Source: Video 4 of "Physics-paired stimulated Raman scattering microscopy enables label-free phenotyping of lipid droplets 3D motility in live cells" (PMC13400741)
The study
The authors build a label-free SRS microscope that records two simultaneous images of the same volume with independent noise, and use the pairs to train a denoising network. Most of the work follows lipid droplets in cultured cells; this movie is of a whole organism.

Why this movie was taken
It is a qualitative proof-of-principle of prolonged label-free 3D imaging in a living, developing zebrafish embryo, not a quantitative phototoxicity test. There is no dye or fluorescent reporter, and no treatment is described. Green is presumably the display colour for SRS signal; the paper works mainly at the CH2 (lipid) band, but the Raman shift for this movie, the embryo's stage and the region filmed are not stated. It is a single panel: a 3D rendering inside a white bounding box. The printed clock (h:min:s) runs from 0:02:36 to 1:12:48 in the usable frames; the interval between volumes is not stated. Scale bar 5 µm.

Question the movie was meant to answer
Can a living embryo be followed in 3D without labels for over an hour, and what do its cells do during that time?

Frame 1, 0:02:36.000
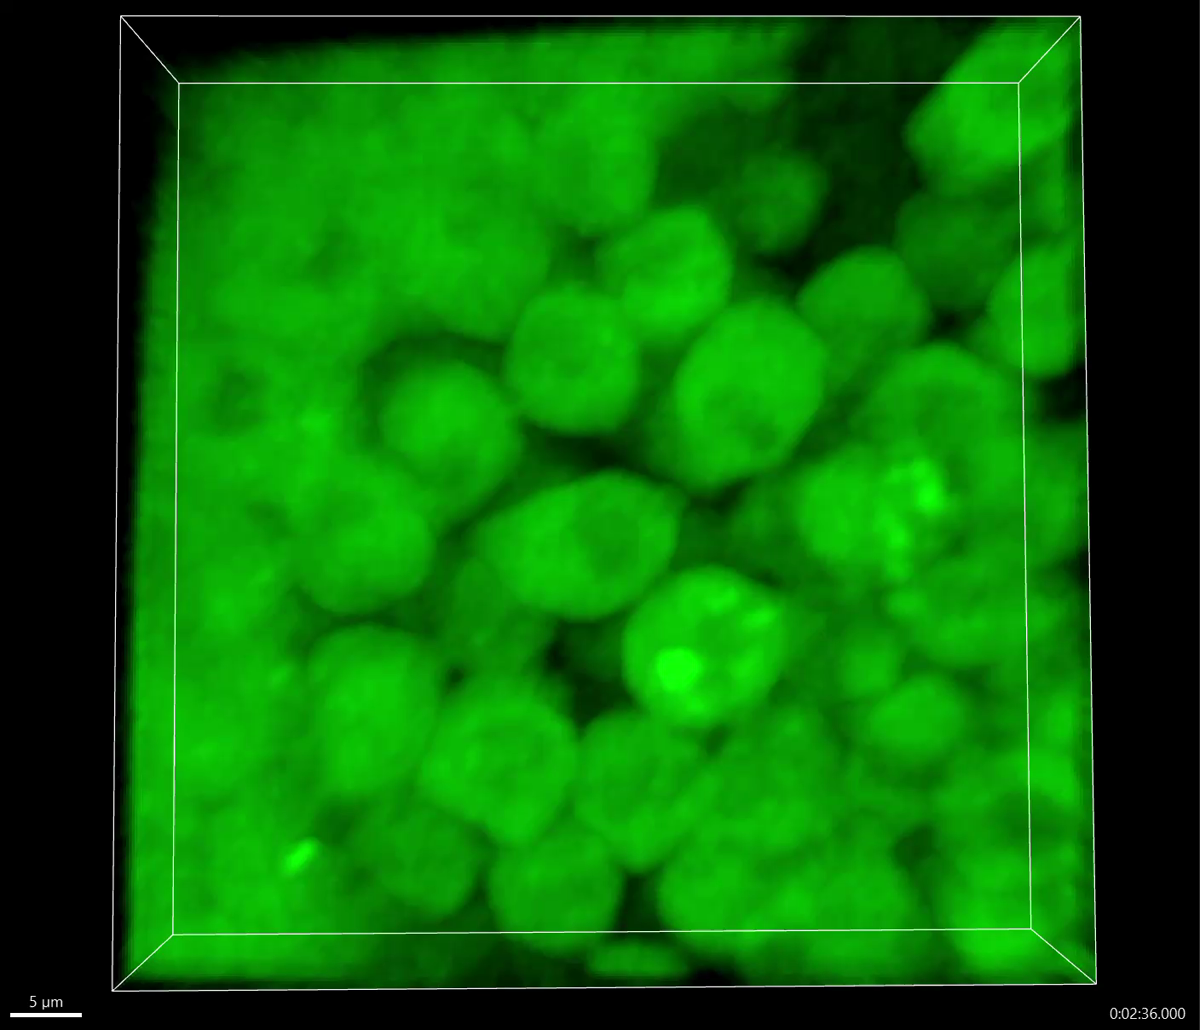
This is living zebrafish embryonic tissue, seen through its own chemistry: if the movie was taken in the CH2 band, as is presumed, lipid-rich membranes and droplets give the strongest signal, proteins contribute too, and watery fluid gives little. Early embryonic cells divide, change shape and crawl by remodelling cortical actomyosin and their adhesions, while drawing on maternally supplied yolk and lipid. The experiment asks whether repeated volumetric imaging can follow such behaviour for over an hour without labels.

At the start, the cells are mostly rounded, about 10 µm across, and loosely packed, with signal-poor gaps that are probably interstitial fluid. One cell near the centre tapers toward its neighbours, suggesting attachment or motility, though a single frame cannot show movement. Several cells contain a smooth, dimmer round region, most likely the nucleus, which has fewer membranes than the surrounding cytoplasm. Two cells stand out for their intensely bright inclusions, one holding a body roughly 3 µm wide plus smaller granules; these could be lipid droplets, yolk-derived granules or engulfed material. To one side, cells merge into a more continuous mass, either compact tissue or cells overlapping in depth. The loose arrangement resembles deep blastoderm cells or mesenchyme, but stage and region are unknown. I see no clear mitotic figure yet.

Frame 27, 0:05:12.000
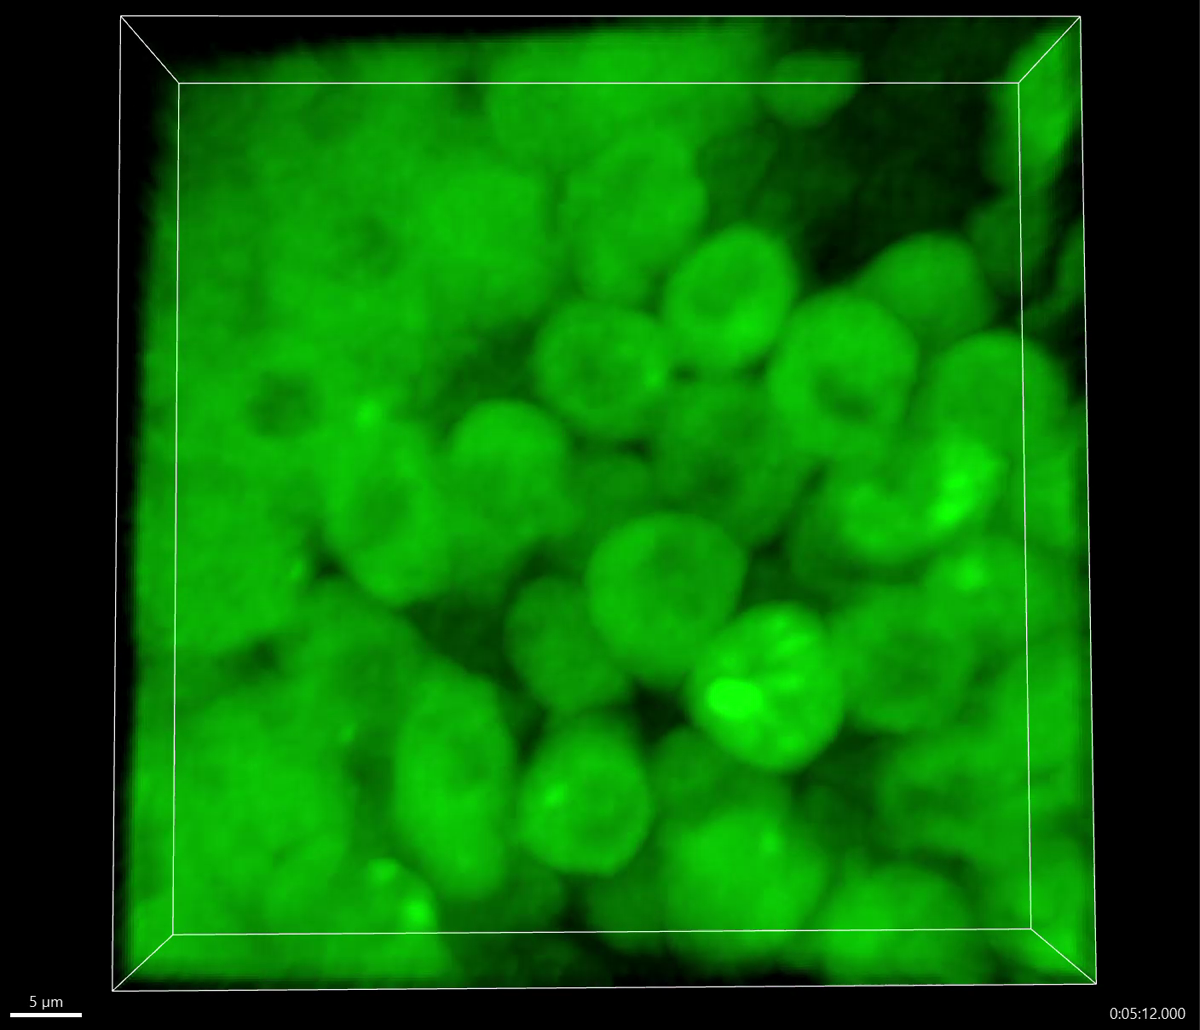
The cells are moving past one another while the whole group shifts together, so this is active or flowing tissue rather than a static packing. Most move about 2-7 µm in 2.6 minutes in roughly the same direction. The shared part could be tissue flow, embryo growth or sample drift, but the unequal displacements and changing neighbours point to real rearrangement.

The tapered central cell loses its pointed ends over about two minutes, becomes nearly round and settles against the cell with bright inclusions. It probably retracted protrusions or released contacts as cortical actomyosin tension rounded it up. Its dim nucleus is still visible, so mitotic entry is not established. A nearby cell does the opposite, lengthening to nearly twice its width, perhaps as it squeezes between neighbours.

The large inclusion stays with its host cell, so it is carried cargo. Nuclei now look clearer and a granule appears in another cell, but movement in depth could explain both.

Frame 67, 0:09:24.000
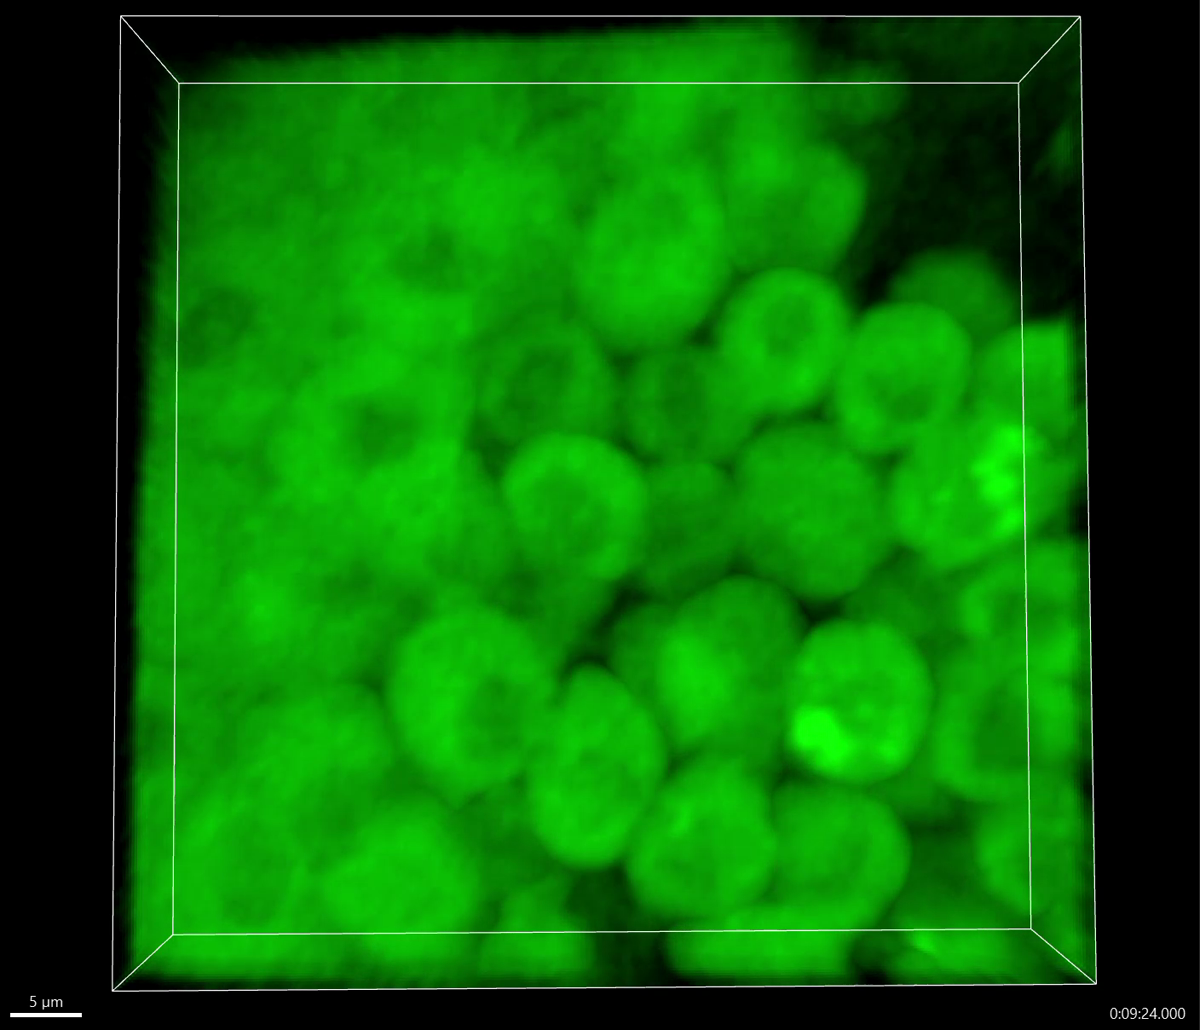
The tissue keeps flowing in the same direction, but as a shearing flow: cells next to the compact mass travel about 8-10 µm in 4.2 minutes, while those bordering the signal-poor space move nearer 4 µm. Drift alone would carry them equally, so neighbour exchange, tissue deformation or rotation must contribute.

The elongated cell shortens by mid-interval, draws out a blunt tip, then settles into an oval between two neighbours. Its lengthening was therefore transient, consistent with a deformable cell squeezing through a crowd by cortical contraction and shifting adhesion. Another cell emerges beside it and narrows the fluid gap, while a cell further up dims, probably sinking beneath others.

The formerly tapered cell loses its clear dim nucleus and gains a brighter interior. Nuclear envelope breakdown is possible, but overlap or a depth change is likelier without visible chromosomes or furrowing. The large inclusion stays with its host as smaller granules rearrange, suggesting cytoplasmic movement or cell rotation.

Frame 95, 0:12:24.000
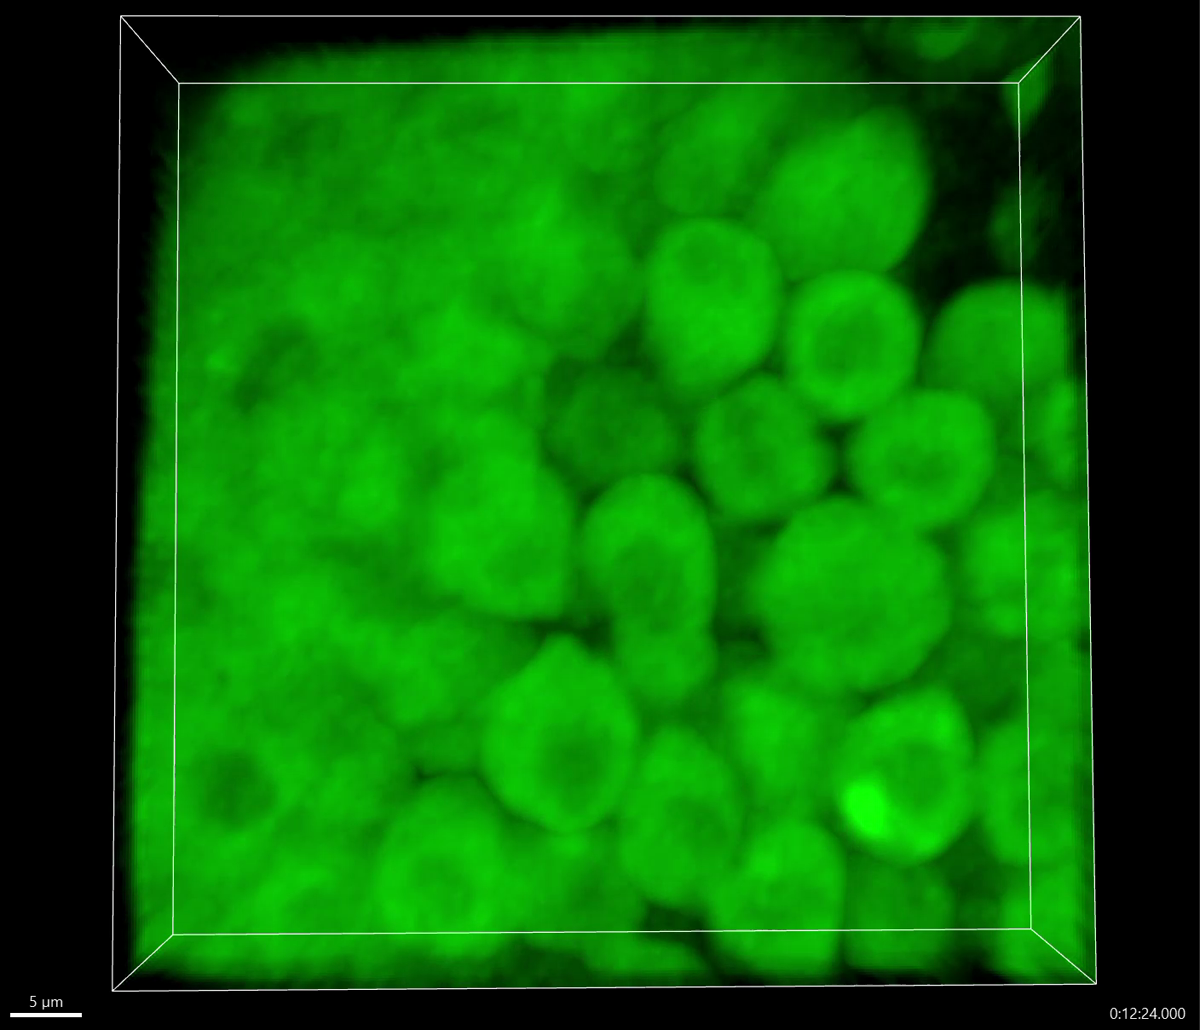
The cells keep travelling together, mostly 5-7 µm in 3 minutes, while advancing into the signal-poor space. The shear is weaker now, so a larger share of the motion could be tissue flow, embryo movement or drift. Local behaviour still differs from cell to cell.

A central cell bulges sideways, then becomes keyhole-shaped, about 16 µm long. Its lower lobe is not new: a dim extension already hangs below it at the start and steadily brightens, while the nucleus shifts down to the waist. The cell is probably moving its body into a lobe it already had, as the lobe rises into view. Zebrafish progenitor cells elsewhere use blebs, pushed out by cortical contraction (PMC4328143); a partly hidden second cell could look similar.

Beside it, a smooth cell without a visible nucleus brightens and widens from about 10 to 13 µm. Growth cannot be that fast, so it is rising into view, rounding for mitosis, or both; the missing nucleus favours mitosis. In a neighbour, the dim nucleus narrows to a bar, then broadens again without division; a tilting or deforming nucleus fits better than a metaphase plate.

The formerly tapered cell is now partly covered, favouring depth change over envelope breakdown.

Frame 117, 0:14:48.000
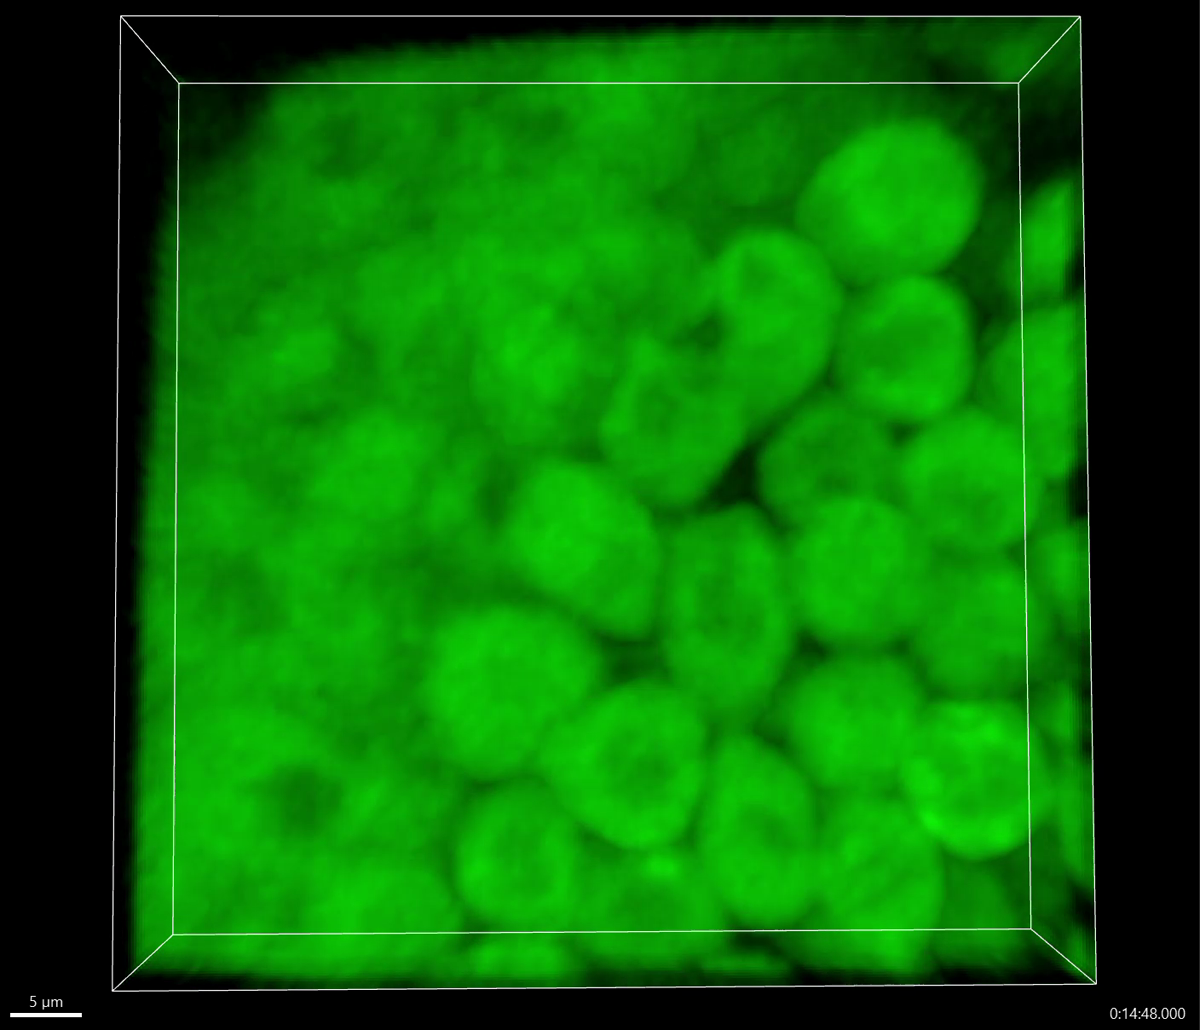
A cell divides in this interval. The smooth 13 µm cell without a visible nucleus lengthens to about 16 µm by 14:00, shows a notch in its outline by 14:12, and is two rounded cells of about 9-10 µm by 14:36. It was therefore most likely in mitosis, rounded up with its nuclear envelope dismantled. In animal cells generally, the anaphase spindle elongates the cell and positions an actomyosin ring that pinches it; neither is resolved here. The daughters remain in contact, with no clear nuclei yet.

The keyhole-shaped cell loses its waist and becomes a nucleated oval, so cytoplasm and nucleus probably moved into the lobe rather than the lobe pinching off. Above, a dim cell rises into view and presses against an elongating neighbour; their blurred border suggests close contact or overlap, not proven fusion.

The large inclusion fades to scattered peripheral granules, probably as its host turns, though dispersal is possible. The shared flow continues.

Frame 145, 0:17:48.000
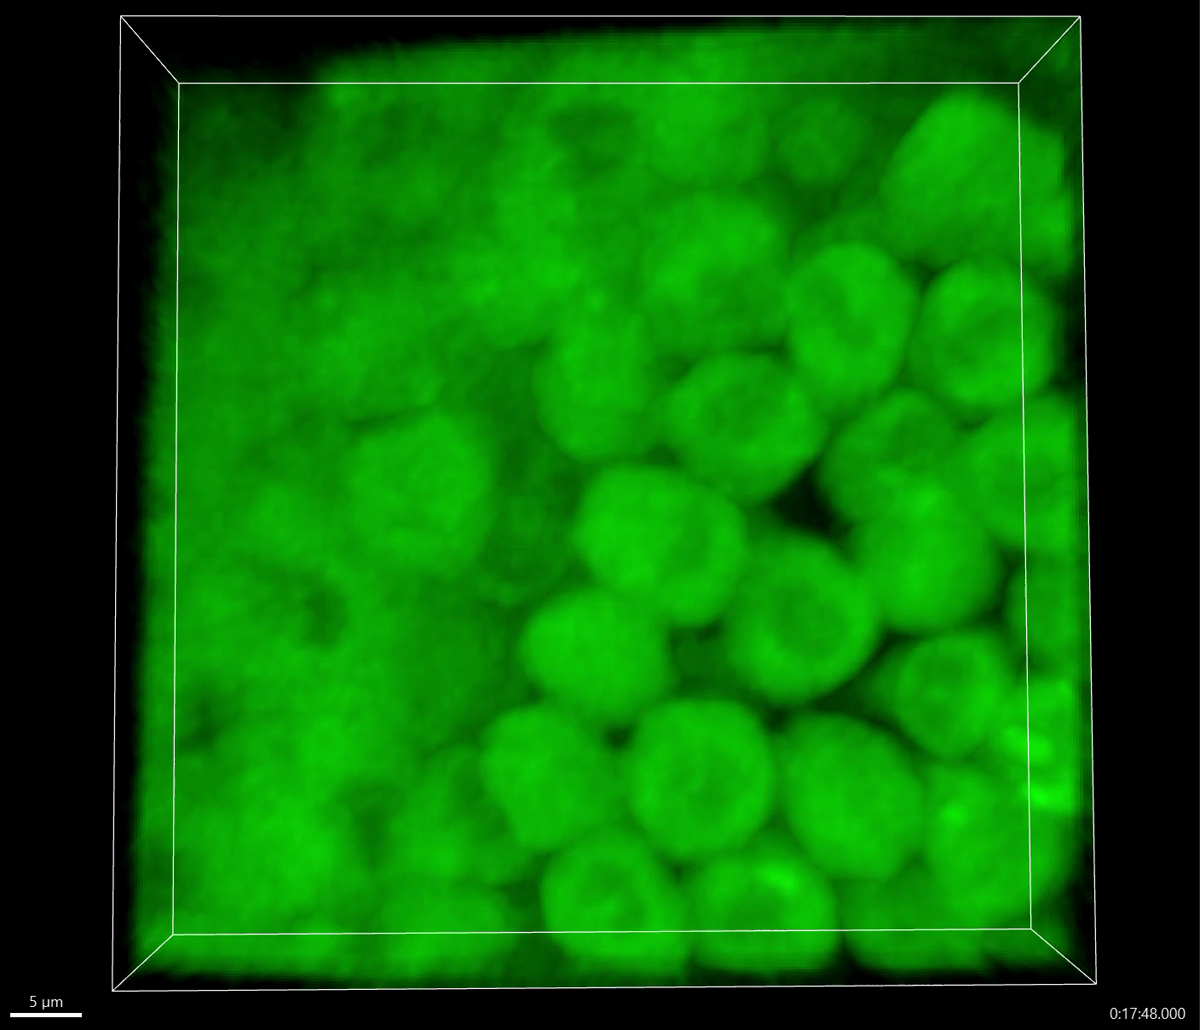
A second cell divides, next to the compact mass. The smooth cell with no visible nucleus, about 12 µm across, is still single at 16:12 and is two rounded cells of 9.5-10 µm by 17:00. Those sizes fit a sphere split in two without growth, so cytokinesis is partitioning existing cytoplasm. Blastula cells elsewhere divide in near-synchronous waves, but two divisions within about three minutes cannot establish that here.

One daughter of the first division stays smooth, without a clear nucleus three minutes after separating, while its sister dims at the volume's edge. The cell just below them, which shows a dim centre inside a brighter rim, is not a daughter: it already lay under the dividing cell, and its nucleus probably comes into view as it turns or rises.

The two cells with the blurred border part into separate nucleated cells, which argues against fusion. Neighbours travel about 4-7 µm, still unequally, carrying the inclusion-rich cell to the volume's edge, where it is partly cut off. In the compact mass, another smooth, large cell becomes distinct, probably by rising; mitosis is unproven.

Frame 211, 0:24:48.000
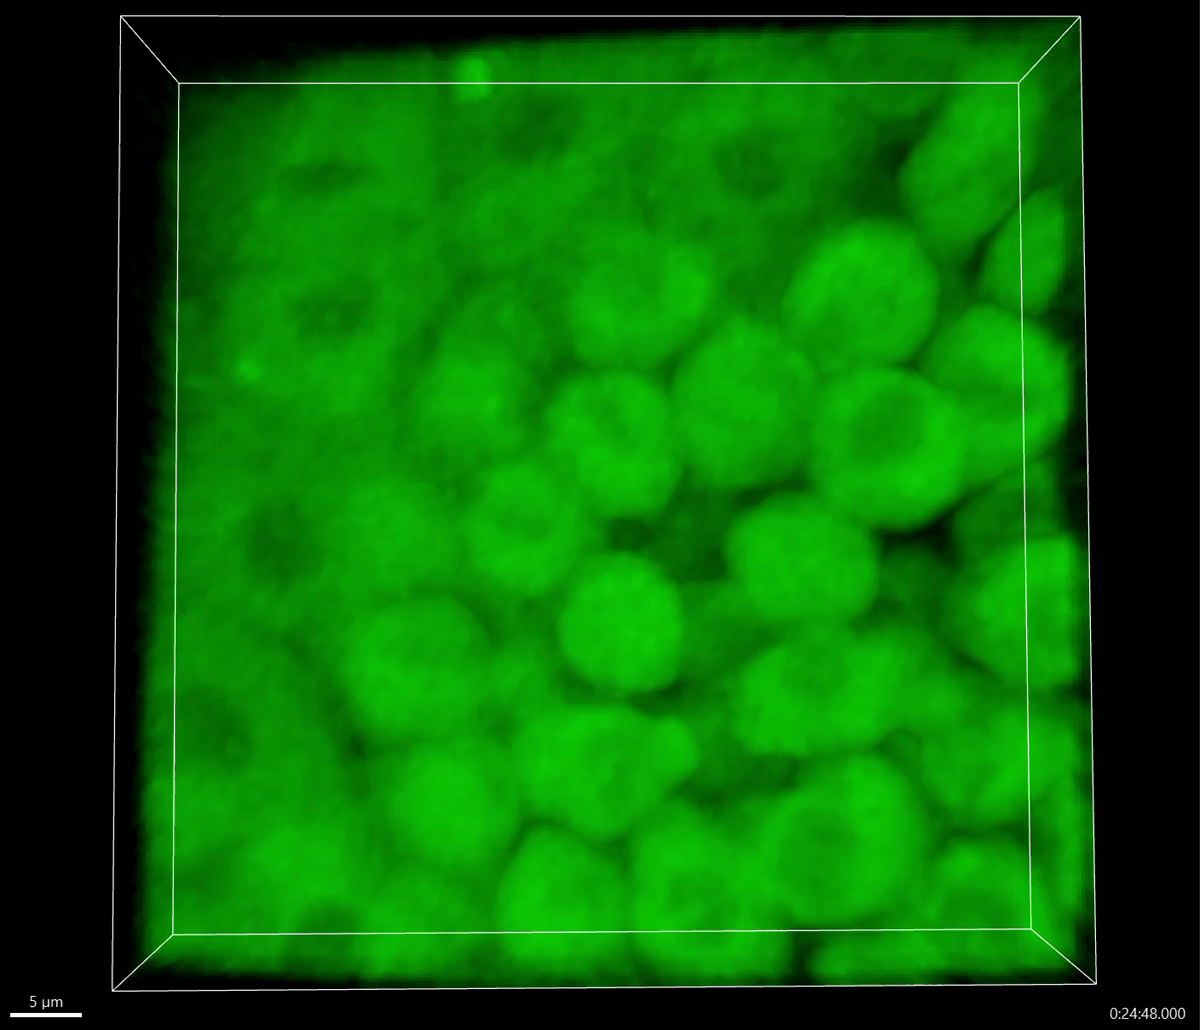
The tissue spends these seven minutes rearranging, and I see no completed division. Cells still travel together, but unequally: one daughter of the second division moves about 15 µm while the cell above it moves roughly 10 µm, so neighbours slide past each other. That daughter stretches from about 10 to 15 µm by 22:24 as it passes between two rounded cells, then partly shortens. Loose adhesion and a pliable cortex would permit such squeezing. The once keyhole-shaped cell dims from 20:12 and is covered by its neighbours, probably sinking, while other cells emerge beside the compact mass.

Small dim centres appear from about 20:12 in one daughter of each division. They are probably re-formed nuclei, some 3-6 minutes after the cells separated, though a change of depth could also reveal them.

The smooth cell in the compact mass now appears to show a nucleus, favouring ascent over mitosis. Another cell pushes a blunt, roughly 3 µm lobe into a gap, resembling a bleb. The inclusion-rich cell has left the volume, so its lipid need not have been consumed. The compact mass resolves into contiguous cells with spaced, dim nuclei, possibly a covering epithelium such as the enveloping layer.

